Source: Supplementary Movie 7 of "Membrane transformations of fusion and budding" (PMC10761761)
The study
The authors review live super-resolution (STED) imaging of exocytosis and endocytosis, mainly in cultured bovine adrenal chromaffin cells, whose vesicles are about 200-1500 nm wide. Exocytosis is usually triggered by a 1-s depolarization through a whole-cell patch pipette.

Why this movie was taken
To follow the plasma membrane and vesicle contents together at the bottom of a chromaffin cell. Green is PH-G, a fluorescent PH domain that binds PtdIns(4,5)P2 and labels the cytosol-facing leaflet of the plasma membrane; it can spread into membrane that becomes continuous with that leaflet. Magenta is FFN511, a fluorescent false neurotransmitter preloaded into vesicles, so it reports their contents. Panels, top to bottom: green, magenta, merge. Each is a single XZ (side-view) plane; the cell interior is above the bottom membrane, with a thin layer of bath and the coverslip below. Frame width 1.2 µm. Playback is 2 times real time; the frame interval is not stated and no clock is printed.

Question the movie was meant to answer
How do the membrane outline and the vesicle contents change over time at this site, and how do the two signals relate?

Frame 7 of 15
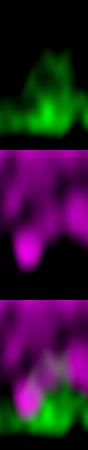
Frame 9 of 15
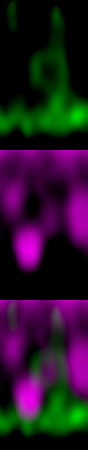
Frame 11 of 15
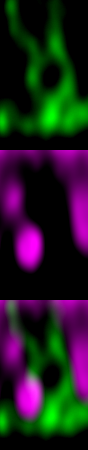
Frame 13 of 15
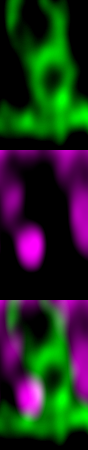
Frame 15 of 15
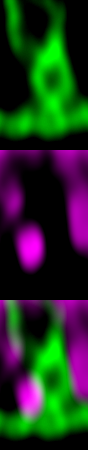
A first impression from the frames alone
PH-G lights the far part of the deeper limb before the part joining the ring. Frames: at frame 9 this limb is an isolated streak far from the ring. It extends toward the ring at frame 10, joins at about frame 11, and its base is weak again in frames 13 and 15. Established knowledge: lipid spreading from a single neck in this plane should label the near membrane first. Inference: PH-G may arrive around the vesicle out of plane, PtdIns(4,5)P2 may be made locally on the vesicle, or the limb may be a separate PH-G-coated structure, such as a fold or another fused vesicle. The last option would weaken the simple two-vesicle reading.

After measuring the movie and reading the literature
Far wall of second vesicle labelled first
In one movie frame, as a deeper vesicle empties, the far part of its wall is visible before the part nearest the first vesicle; uneven brightness in a thin slice with faint signal cut to black may explain this, but tests leave a real far-first arrival of the label open.

A first vesicle has fused at the cell bottom and forms a green ring; a deeper vesicle then empties above it. The reader noticed that the outer wall of that deeper compartment lights up at its far end before the part joining the ring.

The pixels agree, in one event and for one frame. At frame 9 the far stretch reads 33-49 and rows 34-46 are zero; at frame 10 about 90 against 13-33; by frame 11 they join. FFN511 in the deep lumen halves on the same frame (126 to 65), and the streak lies along the border of the emptying region. The streak is thus probably wall of the vesicle that has just fused, and displayed label does not precede release.

Is the order real? Counter-evidence to a display effect comes first. Matching later frames to frame 9's brightness by proportional dimming isolates the far limb in 0 to 3 of 6 frames, depending on the assumed floor, with gaps of at most 13 rows against 17. Subtracting a constant does so in 4 of 6. Frame 10 is as dim as frame 9 in membrane and ring, yet its near wall is visible. The right limb is also far-brighter at frame 9 (64 v 33) and near-brighter at frame 10 (69 v 132). Clipping alone therefore does not account for the frame.

In favour of an imaging cause, the left near wall is dimmer than the far wall in 7 of 7 frames, including after joining (ratio 0.39 at frame 13), and a passing front should leave no trough. The first ring, a known wall, also breaks up at frame 8. Uneven capture of a wall in a thin section, varying between frames and shown above a black floor, remains my leading reading at about 50%. Label entering out of plane gets about 25%; a separate fold, local lipid synthesis or noise share the rest. The mechanism is untested: there is no volume, raw data, frame interval or second membrane label.

Movie 6, the only other compound event, gives no clear repeat: its far piece is at the frame edge in a time-smoothed file. Four single-fusion movies are too fast to test order.

The source paper describes PH-G diffusing into fused membrane and draws uniform outlines; the order is not reported in Figs 2 or 4 or the passages read. The nearest paper opened, a review of the same experiment, does not mention it either. The original study could not be opened. Verdict: the streak is real; its backward order is unexplained but not good evidence for a new route.

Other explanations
1. Label truly reaches the far in-plane wall first, entering around the vesicle out of plane: about 25%. For: both limbs are brighter at the far end at frame 9, the right limb reverses at frame 10, the near/far ratio climbs over frames 9-11, and dimming tests do not reproduce the gap well. Fig. 4bII may be a neighbouring plane with a wider lumen (inference). Against: lasting left trough; membrane diffusion over about 0.5 µm takes a fraction of a second (established scale), and the frame interval is unknown. Missing test: a volume.
2. Separate PH-G-coated fold or third vesicle: about 12%. For: disconnected at frame 9; compartment cut by the top edge. Against: the streak borders the region losing FFN511 and later lines the emptied lumen.
3. Local PtdIns(4,5)P2 synthesis on the vesicle: about 5%. No limb signal above the black level before content loss begins; both start at frame 9. Missing test: a PtdIns(4,5)P2-independent label.
4. One-frame noise or deconvolution fluctuation unrelated to the wall: about 8%. For: membrane columns vary by a log-ratio s.d. of 0.37 between frames. Against: same position and growing from frame 9 to 15.

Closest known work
Nearest opened: PMC9444071 (passages), a review showing PH-mNeonGreen/FFN511 STED XZ of sequential compound fusion. Same: first vesicle releases, then a second fuses with it and releases. Left as possibly new: only the order of labelling along the second vesicle's wall, seen in 1 event, which the returned passages do not mention.
PMC9205584 (Ge 2022, original of the movie): tried, not open.
PMC12526769 (passages): same cells and probe; diffusion of PH-G on fusion, PI(4,5)P2 fall after depolarization, resolution and deconvolution. No order along a second vesicle in the passages returned.
PMC5013665 (passages): STED XZ of PH-mPapaya in chromaffin cells; nothing on order in the passages returned.
PMC5681557, PMC11795275 (search abstracts only): compound exocytosis in mast and beta cells; no PH-domain order in the openings.

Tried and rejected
My first reading, display clipping alone (75%): weakened by the matched tests in a check and lowered to 50% with sectioning and frame-to-frame variation included. My earlier test isolated the far limb in 6 of 6 frames, but only by choosing the subtraction freely; matched in brightness it is 4 of 6.
General dimness at frame 9 as the cause: not enough, frame 10 is as dim.
Repeated or time-smoothed frames in the main movie: rejected (lag-1 correlation -0.09).
Movie 6 as confirmation: rejected. At frames 412-413 the right limb is 173-187 at row 2 and 0 at rows 38-44, but the bright pixels are at x=93-94 of 95, fluctuations are correlated to about 6 frames, and frames 412-419 are roughly a ramp (residual rms 8-13.5).
Single-fusion movies as an order control: too fast. Floor from edge shape: not identifiable.

